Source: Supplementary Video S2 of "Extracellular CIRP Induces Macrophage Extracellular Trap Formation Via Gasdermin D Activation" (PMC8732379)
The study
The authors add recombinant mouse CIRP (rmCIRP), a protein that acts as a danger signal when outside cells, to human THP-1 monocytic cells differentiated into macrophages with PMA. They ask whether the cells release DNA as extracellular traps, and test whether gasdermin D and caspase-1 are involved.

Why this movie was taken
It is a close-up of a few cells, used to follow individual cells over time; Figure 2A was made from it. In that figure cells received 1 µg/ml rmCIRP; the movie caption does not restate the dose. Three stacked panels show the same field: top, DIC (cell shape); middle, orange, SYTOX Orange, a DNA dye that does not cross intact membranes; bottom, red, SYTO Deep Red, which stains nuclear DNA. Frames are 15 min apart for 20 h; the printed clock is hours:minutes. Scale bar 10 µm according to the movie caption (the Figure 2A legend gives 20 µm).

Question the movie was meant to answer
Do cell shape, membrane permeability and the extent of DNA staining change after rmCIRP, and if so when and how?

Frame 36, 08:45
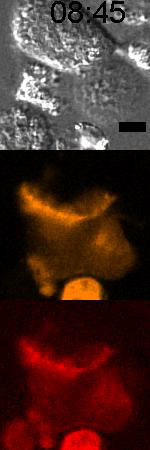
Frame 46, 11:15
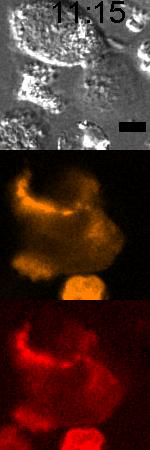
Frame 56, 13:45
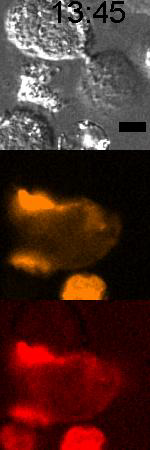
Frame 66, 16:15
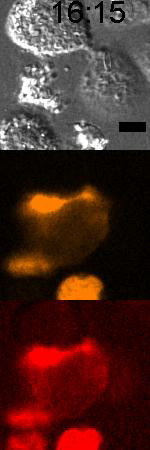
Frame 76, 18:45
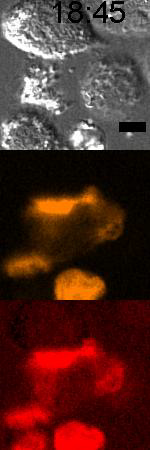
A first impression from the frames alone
A living macrophage clears a sheet of released DNA from its footprint by drawing it to one point on its margin. Seen: at 10:15-11:15 SYTOX Orange haze forms a dome over the right part of this cell's footprint. By 12:00-12:30 the haze is a narrow plume standing on one bright focus at the lower margin. By 13:00 it is a short cone, and by 13:30-13:45 it is gone, with focus and flank crescent fused into a saturated clump. The cleared footprint is SYTOX-dark, so the cell is intact. Known: crosslinked material on motile cells can be capped by actin-driven surface flow, and macrophages can take up extracellular-trap DNA. Inference: this looks like capping of a bystander's chromatin, a mechanical gathering step that could precede or replace uptake. A plume converging on one point is harder to explain by passive spreading or dye loss than by directed transport, but recoil of an elastic DNA sheet pinned at that point remains possible.

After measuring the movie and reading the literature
Spilled DNA slides off one living macrophage
In one cell of one movie, a haze of DNA spilled by a dead neighbour slid about 15 µm sideways across an intact macrophage in 2.5 hours, further than the cell's own edge moved, and joined a bright clump at the cell's margin; whether the cell pulled it or a stretched DNA sheet relaxed was not tested.

This is one event on one cell, and its cause was not tested: the movie has no inhibitor, membrane dye or z-stack.

After a cell dies, its DNA spreads as a sheet reaching a large neighbour above. That neighbour excludes SYTOX in all late frames sampled. From about 9:30 a dome of DNA signal overlies the right part of its footprint; by 13:45 it has gone and a saturated clump sits at the lower left margin. The sequence appears in both dyes, and debris shows only about 3 px of drift.

The first reader's description needs changing. The dome narrows before 11:00, but then keeps a width of 22-29 px while its peak slides left by 42 px, about 15 µm in 2.5 h. The bright focus drifts only 11 px, so the plume passes over it into the clump rather than converging on a fixed point. Its height holds until 12:45 and then collapses within about 75 min. The clump gains as the haze fades, but saturation prevents a balance, and 11-13% of the total may be lost.

A decisive check went partly against a local sweep. While the plume moved 42 px, the cell's right flank retracted 18 px, the sheet's right edge moved about 13 px and the DNA spot on the lower cell about 18 px, all leftward. The lower-margin end did not move. Common movement and retraction could thus account for roughly 40% of the travel. About 24 px, or 9 µm, is left as displacement of DNA relative to the retracting flank.

That excess fits slow release of a tensioned sheet from the cell, or transport by the cell; neither is excluded. Capping is possible but I put it at 0.2. Flow in the cell could not be measured, nor whether DNA lay above or below it. Two earlier episodes on the same cell are confounded by cell movement. No repeat was established in either other movie.

The paper concentrates on the first 4 h; Figure 2 ends by 6 h, and the other figures opened show counts or single times. The nearest opened study filmed macrophages with trap DNA and saw signal decline, without measured sheet travel; trap uptake and fibre recoil are known. What remains new is a small measured movement in one cell, worth an inhibitor experiment rather than a claim.

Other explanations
1. Relaxation of a tensioned sheet tethered to the clump and lower cell, with contacts failing: 0.4 as main driver, overlapping the account above. For: common leftward shift of sheet edge and spot, persisting strand to the lower cell, final drop in about 75 min. Against: the plume moves more than twice as far as any of these, steadily.
2. Simple carriage with the retracting flank: 0.15 alone. For: flank moves 18 px the same way. Against: it accounts for under half the distance, and the plume starts left of the flank and falls further behind its edge (gap 17 px at f44, 41 px at f54).
3. Pulling by the lower cell: 0.1; its DNA spot moves left and up, so a redirected pull is possible.
4. Nuclease or dye loss alone: under 0.1; position shifts and both dyes agree, though 11-13% of total may be lost.
5. Drift, glare or display: under 0.05; both channels move alike.
6. Vital trap release by this cell (PMC12350110): under 0.05; the haze is continuous with the dead cell's sheet.
7. Uptake: not seen; sampled interior stays SYTOX-dark, though SYTOX loss after uptake would not be detected.

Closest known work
Nearest opened: PMC13574648 (passages), macrophage-neutrophil co-cultures filmed every 15 min with SYTOX Green; DNA signal falls and material is processed, qualitatively, mechanism left open by its authors. Same: live macrophages with trap DNA over hours. Left as new: measured sideways travel of a DNA sheet relative to one intact macrophage. Also opened: PMC7977263 (passages), synovial macrophages engulf SYTOX-labelled traps, an uptake measure. PMC12350110 (passages), same laboratory and stimulus, living macrophages release small traps; source, not gathering. PMC6414652 (passages), stretch and sudden recoil of fibres when adhesion fails; supports the plausibility of the recoil rival, in fibroblast-type cells. Abstract only: PMC5668372, platelets pull and densify fibrin; PMC10445685, trap efferocytosis; PMC13649258, DNase at phagocytic cups.

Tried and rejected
My first draft called the cell margin nearly static; that holds for the lower-margin end but not for the right flank, which retracts 18 px, so the claim was narrowed. Flow tracking inside the cell failed (0.35-0.63, against 0.89-0.98 for debris over f43-56 and 0.92 at f57): uninformative. A local-variance edge measure ran into the neighbour. Automated focus picking merged with the clump, replaced by peak finding. Edge blur does not place haze above or below the cell (plume 3-16 px, clump 9-11). Template search for this cell in Video 1 scored 0.5 or less. Cleared pixels in Video 1: 579 of 8089 (PBS) and 5968 of 47998 (rmCIRP), but the five largest rmCIRP events viewed are mostly patches displaced, lost or reshaped, so this is no repeat count. Earlier episodes: right box 60.7k to 3.1k while left arm 22.5k to 90.6k (f17-27), then arm 88.4k to 7.1k (f27-31) (printed frame numbers); fixed boxes on a moving cell.

